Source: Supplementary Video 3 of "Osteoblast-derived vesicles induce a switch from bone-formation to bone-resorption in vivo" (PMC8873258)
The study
The authors image osteoblasts in the skull bone of living mice and in culture, look for small ECFP-positive vesicles near the cells, and test whether such vesicles have any effect on bone cells.

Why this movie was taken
It is one of the culture movies that go with the imaging in living mice. Primary osteoblasts were grown from bone marrow of Col2.3-ECFP reporter mice for 10–14 days, with no added dye or vesicles. ECFP (cyan) is driven by a 2.3 kb type I collagen promoter fragment, so it marks mature osteoblasts and not immature ones; ECFP-positive vesicles are also cyan. The paper calls vesicles of 1 µm or less "small osteoblast vesicles". Single panel, confocal time-lapse. The printed clock runs from 0 to 48 min; the frame interval is not stated, but about 26 distinct frames suggest roughly 2 min. Playback 600×. Scale bar 10 µm.

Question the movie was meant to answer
How do small ECFP-positive vesicles outside the cells behave over time relative to nearby mature osteoblasts?

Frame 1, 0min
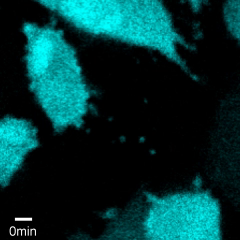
These are mature osteoblasts, the cells that secrete the type I collagen-rich matrix of bone. The Col2.3 promoter fragment drives ECFP in them, and the protein fills the cell body and its processes, so any vesicle that encloses some of their cytoplasm should carry ECFP away. Cells in general can shed such parcels by budding from the plasma membrane or by leaving fragments of processes behind, and neighbours can capture or engulf them. The movie probes whether such vesicles stay put, drift, or approach and join mature osteoblasts.

At the start, several spread, strongly ECFP-positive osteoblasts border a gap. One extends a tapering process into it, and the osteoblast below bears short protrusions on the facing edge. Fainter cells probably express less reporter or lie partly out of focus. In the gap sit a few separate ECFP-positive puncta, three of them prominent and roughly 20–30 µm from the lower osteoblast. They look 2–3 µm wide, above the 1 µm cutoff, although blur inflates small objects.

The dark gap need not be empty: immature, ECFP-negative cells would be invisible, so puncta could lie on or inside them. One frame cannot reveal which cell released them, or exclude thin processes linking them to a cell.

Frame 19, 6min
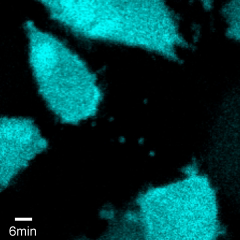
The osteoblasts are crawling and reshaping while most of the puncta between them stay put, so the gap is narrowing because the cells move. The elongated osteoblast advances its gap-facing edge about 8 µm. It first puts out faint, thin protrusions at 3 min, then its thicker body fills that space while its opposite end narrows to a tail. That order fits actin-driven protrusion followed by contractile forward flow, though neither is labelled. The lower osteoblast also pushes its gap-facing edge and a ruffled protrusion forward, whereas the upper one withdraws its long process by roughly 12 µm, mostly in the first 3 min.

The three prominent puncta shift by only about 1 µm. Particles this size floating free should wander several micrometres in 6 min, so they are probably held by matrix, the dish or an unlabelled cell. A punctum beside the elongated osteoblast may have moved with its edge, but its identity is uncertain. No contact or uptake is visible, and two cells advancing does not yet show attraction.

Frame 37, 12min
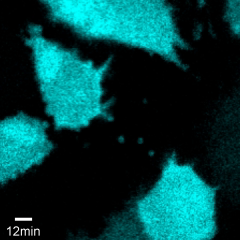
The elongated osteoblast now reaches a stationary punctum in the gap. It was still separate at 9 min, but by 12 min a short process ends on its position, in a small bulb. The cell came to the punctum, which had barely moved. A second punctum, nearer the edge, can no longer be told apart from 9 min, as the cell covers its position. Adhesion or engulfment could explain both, but so could overlap in depth, so uptake is not shown.

The elongated cell broadens and grows finger-like protrusions several micrometres long, probably actin-based. The lower osteoblast swings its ruffle toward the puncta, then its body fills in behind, cutting the distance to the nearest from roughly 20 to 10 µm. The neighbouring osteoblast on the other flank spreads too, narrowing its gap to the elongated cell from about 12 to 4 µm. The upper osteoblast shows a thin strand again at 9 min, about 13 µm long, but it has shortened by some 8 µm at 12 min. That fits a brief regrowth, or a retraction fibre passing through focus.

The three prominent puncta remain within 1 µm of their earlier sites, strengthening the case for anchorage. Protrusions also form away from puncta, so directed attraction remains unproven.

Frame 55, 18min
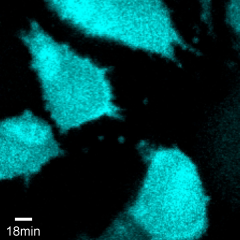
The lower osteoblast has crawled onto two of the three prominent puncta, in sequence. By 15 min its body has advanced and a faint extension touches the nearest punctum, which has barely moved. By 18 min a dim veil, probably a thin lamellipodium holding little ECFP-filled cytoplasm, covers that site and reaches the second, where a spot remains at its tip. The first punctum can no longer be distinguished, which fits engulfment, fusion or simple overlap in depth. The second has shifted about 2 µm toward the cell since 12 min while the third stayed fixed, so the veil or an unresolved process may be pulling it.

The elongated osteoblast spreads a veil over the punctum it reached earlier. A compact spot still shows within this veil at 15 min, within 2 µm of the old site, and is lost once cell body and fingers fill in by 18 min. Contact therefore does not erase a punctum at once, and thicker cytoplasm alone could hide it.

A new punctum appears at 18 min in the open gap, roughly 11 µm from the elongated cell and about 12 µm from the third punctum. It has no visible link to either cell, so it may have drifted or come into focus; no shedding is visible. The small punctum on the elongated cell's far side has not moved since the start. Contact still arises mainly from cell migration, and cargo transfer remains unshown.

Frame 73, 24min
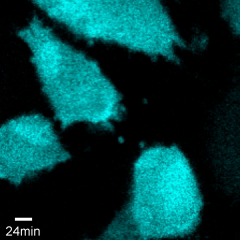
The lower osteoblast shows that touching a punctum need not mean taking it in. By 21 min the outer fringe of its thin veil is gone, leaving the second prominent punctum distinct and within about 1 µm of its 18 min position, so any attachment was weak or brief. Over the same 3 min the cell body fills in the veil's base and spreads 5–8 µm along that flank. Its margin then creeps up almost against the punctum by 24 min. Loss of the fringe while the body advances is typical of ruffling lamellipodia. The first punctum remains undetected.

The elongated osteoblast turns its fingers into broader ruffles and sends a faint sheet about 8 µm into the gap, toward the punctum that appeared at 18 min. That punctum is gone by 21 min, when the visible sheet still stops about 2 µm short of it. The sheet's dimmest fringe only approaches the site at 24 min and is fainter than the punctum was, so simple masking is unlikely. An unresolved process could have captured it, but an object seen in a single image may equally have drifted through the focal plane.

The third prominent punctum and the small one beyond the elongated cell stay fixed, so nearby vesicles have different fates and anchorage remains the best explanation for most.

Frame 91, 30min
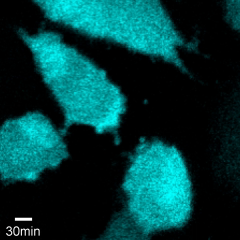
The elongated osteoblast catches up with the third prominent punctum and appears to attach to it. By 27 min its faint sheet has become a tapering process ending on the punctum, which has hardly moved. By 30 min the process is a thin stalk with a bulb at its end, displaced about 2 µm sideways. The small punctum beyond this cell stays fixed, so stage drift is not the cause, and adhesion to the moving process probably pulled the vesicle off its anchor. The bulb stays outside the cell body, so this shows contact and not uptake.

The second punctum also moves for the first time since contact, about 3 µm between 27 and 30 min, together with the lower osteoblast's advancing edge. The cell could be pushing it or carrying it attached, yet it remains distinct. That cell sends up a faint sheet that is lost by 30 min, while its body shifts sideways and its far flank retracts about 6 µm.

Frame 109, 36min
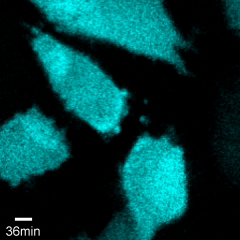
Two of the contacts appear to come apart, so a vesicle can probably touch an osteoblast, move with it and separate again. By 33 min the elongated osteoblast has lost its thin stalk, and a dim spot, probably the third punctum, lies free about 5 µm further out. By 36 min that spot is gone. A bright knob sits on the cell's margin, but it is over 10 µm away and may be a ruffle, so recapture and loss from focus both remain possible.

The second punctum rides out about 5 µm at the tip of a short protrusion of the lower osteoblast. By 36 min the protrusion has been absorbed into the margin, and a punctum of similar width and brightness, with a dim companion, lies some 8 µm beyond. It could be the carried vesicle, now released, but no image catches it in transit, so a fresh parcel pinched off the protrusion is also possible. The small punctum beyond the elongated cell stays fixed, arguing against drift.

The elongated cell also retracts its tail and its rear flank, breaking its apparent link to the neighbouring osteoblast, while its front barely advances.

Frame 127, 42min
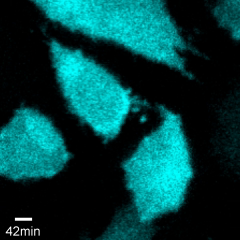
Both osteoblasts keep moving around the vesicles, while the punctum seen beyond the lower cell at 36 min stays within about 1 µm. If that cell did release it, it has settled on matrix or an unlabelled cell and is not drifting. The lower osteoblast turns a faint sheet into a protrusion about 10 µm long by 39 min, then fills in behind it. This lobe passes beside the punctum, leaving it in a recess still roughly 8–10 µm away, so proximity does not guarantee capture. Between 39 and 42 min the cell draws in its trailing stalk, probably by contraction.

The elongated osteoblast puts out a small knob at 39 min, followed by a faint, irregular veil that spreads over the site of the small outlying punctum by 42 min. A brighter spot within the veil, about 1 µm from that site, is probably the same punctum, so it has been touched or overlapped but is not clearly taken in. The cell's rear retracts about 13 µm, leaving faint strands or specks, possibly retraction-fibre remnants. Such residues could become vesicles, but these are near background.

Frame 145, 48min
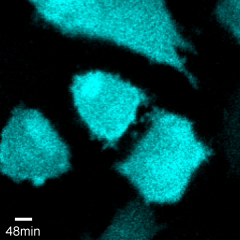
The elongated osteoblast finally lets go at its rear and compacts. Its tapered back end recoils about 20 µm by 45 min and 4 µm more by 48 min, as expected when rear adhesions fail under actomyosin tension. The cell shortens and rounds, its rear region brightens, probably because cytoplasm piles up thicker there, and its front advances about 6 µm over the veil's site. As the veil withdraws at 45 min, a small spot as bright as the outlying punctum is visible again just off the cell's edge, about 2 µm from its old site. If it is the same vesicle, it survived being covered and may have been nudged by the cell. By 48 min it is lost in the advancing margin, so uptake remains unproven.

The punctum between the two osteoblasts is caught in a closing gap but still does not move. At 45 min a second speck joins it beside the elongated cell, with a thin process of the lower cell nearly touching. By 48 min that cell's margin fills in beside it, and a dimmer spot remains at the punctum's site, with another speck further along the gap. The lower cell also extends a faint strand outward, then fills part of its path, while its rear withdraws about 13 µm.

Overall, mostly anchored vesicles meet osteoblasts because the cells migrate; contact, displacement and disappearance are visible, but internalisation is not demonstrated.

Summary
Mature osteoblasts filled with Col2.3-driven ECFP crawl across a gap holding small ECFP-positive puncta. They work by repeated cycles: thin processes and veils probe, thicker cell body fills in, and the rear retracts, probably through actin protrusion and actomyosin contraction. From 0 to 12 min the puncta lying clear of the cells move about 1 µm or less, so they are probably anchored; only one beside the elongated osteoblast shifts, with that cell's edge. The elongated osteoblast reaches one punctum at 12 min, and the lower osteoblast covers another by 18 min. The lower cell's veil then touches a second punctum and withdraws (18–24 min). One punctum appears in the open gap at 18 min and is gone by 21 min. At 27–30 min the elongated cell contacts and displaces the third. By 36 min the second and third contacts appear to have come apart, and the lower cell may have released its punctum. An outlying punctum stays at one site from the start until the elongated cell's veil covers it at 42 min. It probably reappears at the cell's edge at 45 min before being lost at 48 min. By then that cell has recoiled its rear, and a stationary but dimmer punctum remains in the narrowed gap.

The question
The movie answers this partly. Vesicle-like puncta outside the cells mostly stay in place, and osteoblasts reach them by migrating (0, 12 and 24 min). Once contacted, puncta may be moved, left separate or lost from view (18–36 min), and most are no longer distinguishable by 48 min. This is consistent with uptake by mature osteoblasts, but one optical plane, images 3 min apart and one colour shared by cell and vesicle cannot separate engulfment from fusion, overlap or loss of focus. Puncta still seen within a thin veil (15 and 42 min) show that being covered is not the same as being taken in. The puncta look 2–3 µm wide, so blur leaves open whether they are true small osteoblast vesicles. Their release, parent cell and any directed attraction are not shown.

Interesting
The leading edges of the elongated and lower osteoblasts advance roughly 30–45 µm in 48 min, near 1 µm/min. That is about ten times the mean 4.8 µm/h reported for Dmp1-positive late osteoblast-lineage cells in early calvarial cultures, although that was whole-cell tracking every 30 min (PMC6759523). The motion is clear; its meaning is not. Tracking many cells with an osteocalcin or second lineage marker would show whether this is a motile subset.

The two cells converge while the upper osteoblast stays largely in place. They may sense each other, the vesicles or a shared substrate cue, or this may be chance; confidence is low. Comparing tracks toward vesicle-rich, vesicle-free and bead-bearing gaps would help.

Processes appear to pull puncta off their sites and later let them go (27–36 min), so osteoblasts might redistribute vesicles as well as take them up. Anchorage and later capture would fit reports that matrix vesicles bind collagen through integrins and that osteoblast-like cells endocytose them, though those are only 50–150 nm wide (PMC10454939). Confidence is moderate for displacement and low for release. Fast three-dimensional imaging of differently labelled vesicles with a membrane marker, with and without integrin blockade, would test this.

